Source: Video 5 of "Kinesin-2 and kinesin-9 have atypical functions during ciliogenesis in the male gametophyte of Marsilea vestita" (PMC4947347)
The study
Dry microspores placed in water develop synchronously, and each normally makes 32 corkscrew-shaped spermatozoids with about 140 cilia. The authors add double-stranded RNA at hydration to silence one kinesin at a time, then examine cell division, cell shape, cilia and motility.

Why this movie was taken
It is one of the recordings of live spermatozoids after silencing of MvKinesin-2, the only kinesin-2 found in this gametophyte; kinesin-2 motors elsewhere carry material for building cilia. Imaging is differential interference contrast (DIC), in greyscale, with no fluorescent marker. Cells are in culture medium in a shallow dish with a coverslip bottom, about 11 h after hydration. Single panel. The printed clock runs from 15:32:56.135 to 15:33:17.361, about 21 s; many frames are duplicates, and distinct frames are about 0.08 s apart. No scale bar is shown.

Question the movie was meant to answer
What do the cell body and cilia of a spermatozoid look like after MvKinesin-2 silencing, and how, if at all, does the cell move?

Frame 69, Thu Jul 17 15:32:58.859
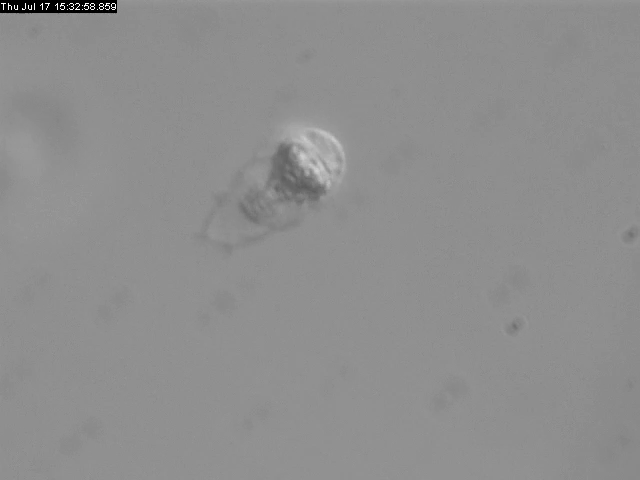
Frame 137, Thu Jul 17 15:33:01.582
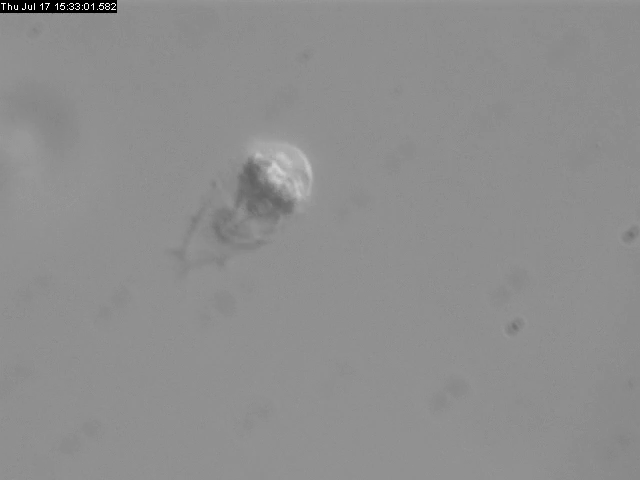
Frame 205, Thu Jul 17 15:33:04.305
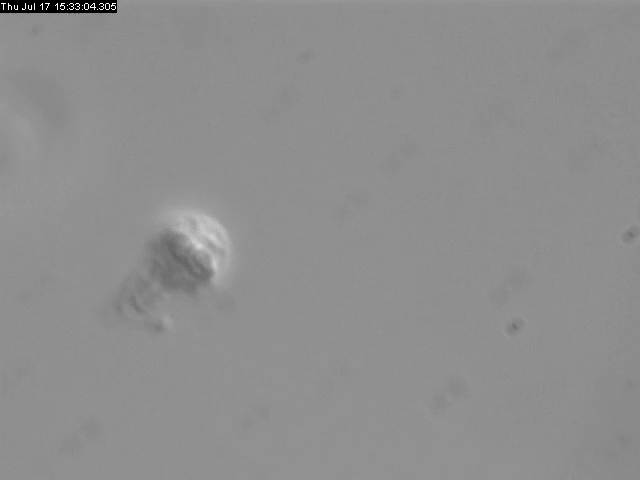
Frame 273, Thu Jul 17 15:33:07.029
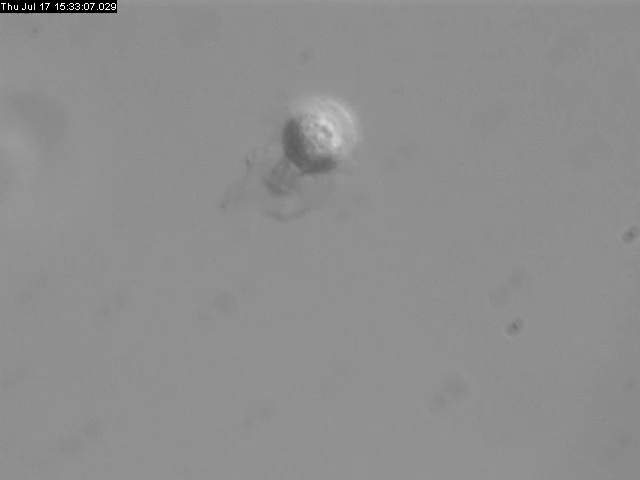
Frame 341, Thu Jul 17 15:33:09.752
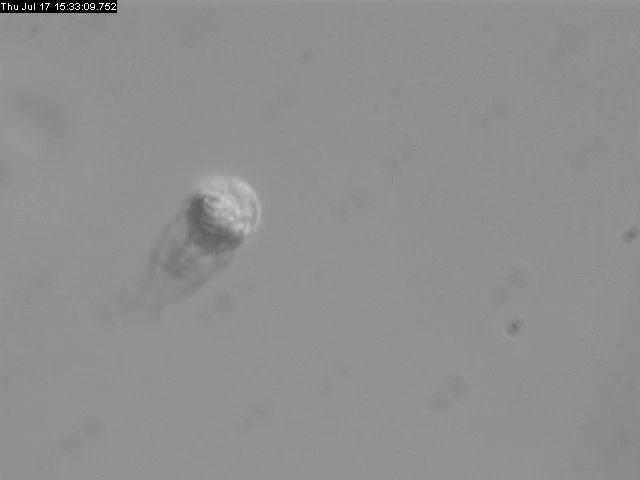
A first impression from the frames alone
The coil end goes out of focus near each forward stall while the vesicle stays sharp, so the cell may pitch in depth before it reverses. Seen: late in several advances the coil and cilia blur and look short, while the vesicle stays crisp and shows bands nearly face on (31, 46, 394). Once the cell backs up, the coil and basket are usually sharp again (61, 69, 349). A sharp vesicle rules out a whole-field focus change. Inference: the front tips up or down as forward progress fails. The nose could be meeting the coverslip or another boundary, with contact triggering or mechanically forcing the reversal. This would make the stall partly an effect of geometry or touch, not only of weak thrust. Fast beating could blur cilia, but explains a blurred coil body less well.

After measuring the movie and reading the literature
Front blur follows position and focus; contact unproven
A fern sperm cell that shuttles back and forth shows a clearly blurred front end at three of six forward turns, but the blur varies with the microscope's focus and was absent at one turn, so this one film cannot show that the front tips or hits the glass.

After silencing of MvKinesin-2, one spermatozoid rolls and shuttles along a line, coil end first, with six forward turns in 21 seconds. The first reader saw the coil and long cilia blur near the forward end while the vesicle stayed crisp, and suggested that the nose tips in depth, perhaps against glass. Depth was not recorded, so neither tipping nor contact can be tested directly.

The blur is real but not universal: clear at three of six turns (229, 326, 404), weak at two, absent at 484. Outside periods of changing focus, coil sharpness and brightness fall with forward position more strongly than in any of 491 shifted controls. After frame 442 the relation reverses. At the three blurred stalls the vesicle's rear rim softens too, and foreshortening could not be measured.

A separate object at the left edge changes sharpness around frames 245-270, 350-376 and 412-442. The focal plane evidently moved, so a sharp vesicle cannot exclude focus changes, although the three clear stalls lie outside these periods.

The simplest reading is a tilted cell moving along an inclined line through a thin focal plane. Position-matched coil sharpness shows no consistent advance/retreat difference over six cycles, and across the six stalls coil blur and darkness track the left-object focus gauge (r 0.95, permutation p 0.004, chosen after seeing the data), which fits the sharp stall at 484. One of five other movies shows a kinesin-9B knockdown cell with sharp vesicle and blurred coil and no shuttle.

Some measurements go the other way. The coil/vesicle ratio, the measure that the first reader proposed, is higher on retreat in all six cycles, and is lowest about 0.2 s before the turn. Faster retreat blurs the vesicle and explains part of this, not all. Frame by frame, the gauge adds little beyond position. Pitching therefore stays open at about 25%.

Contact is weaker. Three turns lie within 9 px, but the other three lie up to 84 px away, no surface is seen, and rear turns occur without apparent obstacle. A tilted approach to flat glass remains possible. The shuttle is not stage motion, because the left object stays put.

The paper describes these cells as long-ciliated, rolling and swimming in place, with in-focus stills; I found no blur or depth analysis. The nearest opened paper shows Paramecium retreating repeatedly from a real dead end, and contact triggers such retreats only about one time in ten. What is seen is position-linked blur in one cell; why it reverses is untested.

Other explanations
1. Nose pitches at each stall without contact. FOR: clear blur at 3 of 6 stalls; ratio higher on retreat in 6 of 6 cycles and lowest just before the turn. AGAINST: coil sharpness itself has no consistent direction effect; sharp at 1 of 6, though focus had shifted. Not excluded. About 25%.

2. Contact with coverslip or other boundary triggers or forces reversal. FOR: 3 of 6 turns fall within 9 px (43, 34, 35), and blur tracking the focus gauge could fit a fixed stall depth. AGAINST: the other 3 turns fall at -41, -34 and 1, so there is no fixed wall in the image plane (a tilted approach to flat glass remains possible); no surface is visible; rear turns show no obstacle. The test needed cannot be run. About 8%.

3. Beat or motion blur. AGAINST: slowest near the turns; coil body smooth and dark. FOR: speed does lower vesicle sharpness. About 5% for the coil blur.

4. Operator refocusing alone. It fits whole-cell blur at about 250-266, 355-372 and 415-437, but the three blurred stalls lie outside my windows. About 5% as the sole cause.

5. Stage or bulk movement causing the shuttle. AGAINST: the left-edge object does not travel with the cell, and the second cell is near the top of its path when this cell is at its lowest, about 481-491. Unlikely.

Rivals 1-3 can coexist with the main explanation.

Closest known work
Nearest opened: PMC4052044 (by keyword): Paramecium repeatedly meets a capillary dead end, backs up and advances again. Same: repeated advance and retreat. Differs: a known obstacle, a ciliate, millimetre scale. Left as new: only that one long-ciliated fern spermatozoid shuttles, with position-linked coil blur; no contact is shown.

PMC4947347 (opened by keyword): same movie; long cilia and rolling in place, no depth or reversal analysis found.

PMC10206458 (opened by keyword): Paramecium against pillars; avoiding reactions are mechanically triggered only about 10% of the time. Same: tests contact. Differs: visible obstacles, ciliate, many cells.

PMC4667638, PMC8531007 (abstracts only): sperm near surfaces; 3D tracking of Tetrahymena.

My six searches returned no study of depth or surface-triggered reversal in fern spermatozoids.

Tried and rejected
Basket length (97th percentile) saturated at the search radius. Contiguous coil-tip length failed at contrast crossings. The 9B tracker jumped between objects, so its turn counts and ratios are not used; that movie was judged by eye. Control movie: the tracker found no axial reversals over 20 px. Vesicle brightness did not separate pitch from translation, since focus-change windows gave no clean signed calibration. Duplicate removal by difference threshold failed, so all frames were kept and circular shifts used. Coil/vesicle ratio went against a pure position account in 6 of 6 cycles.

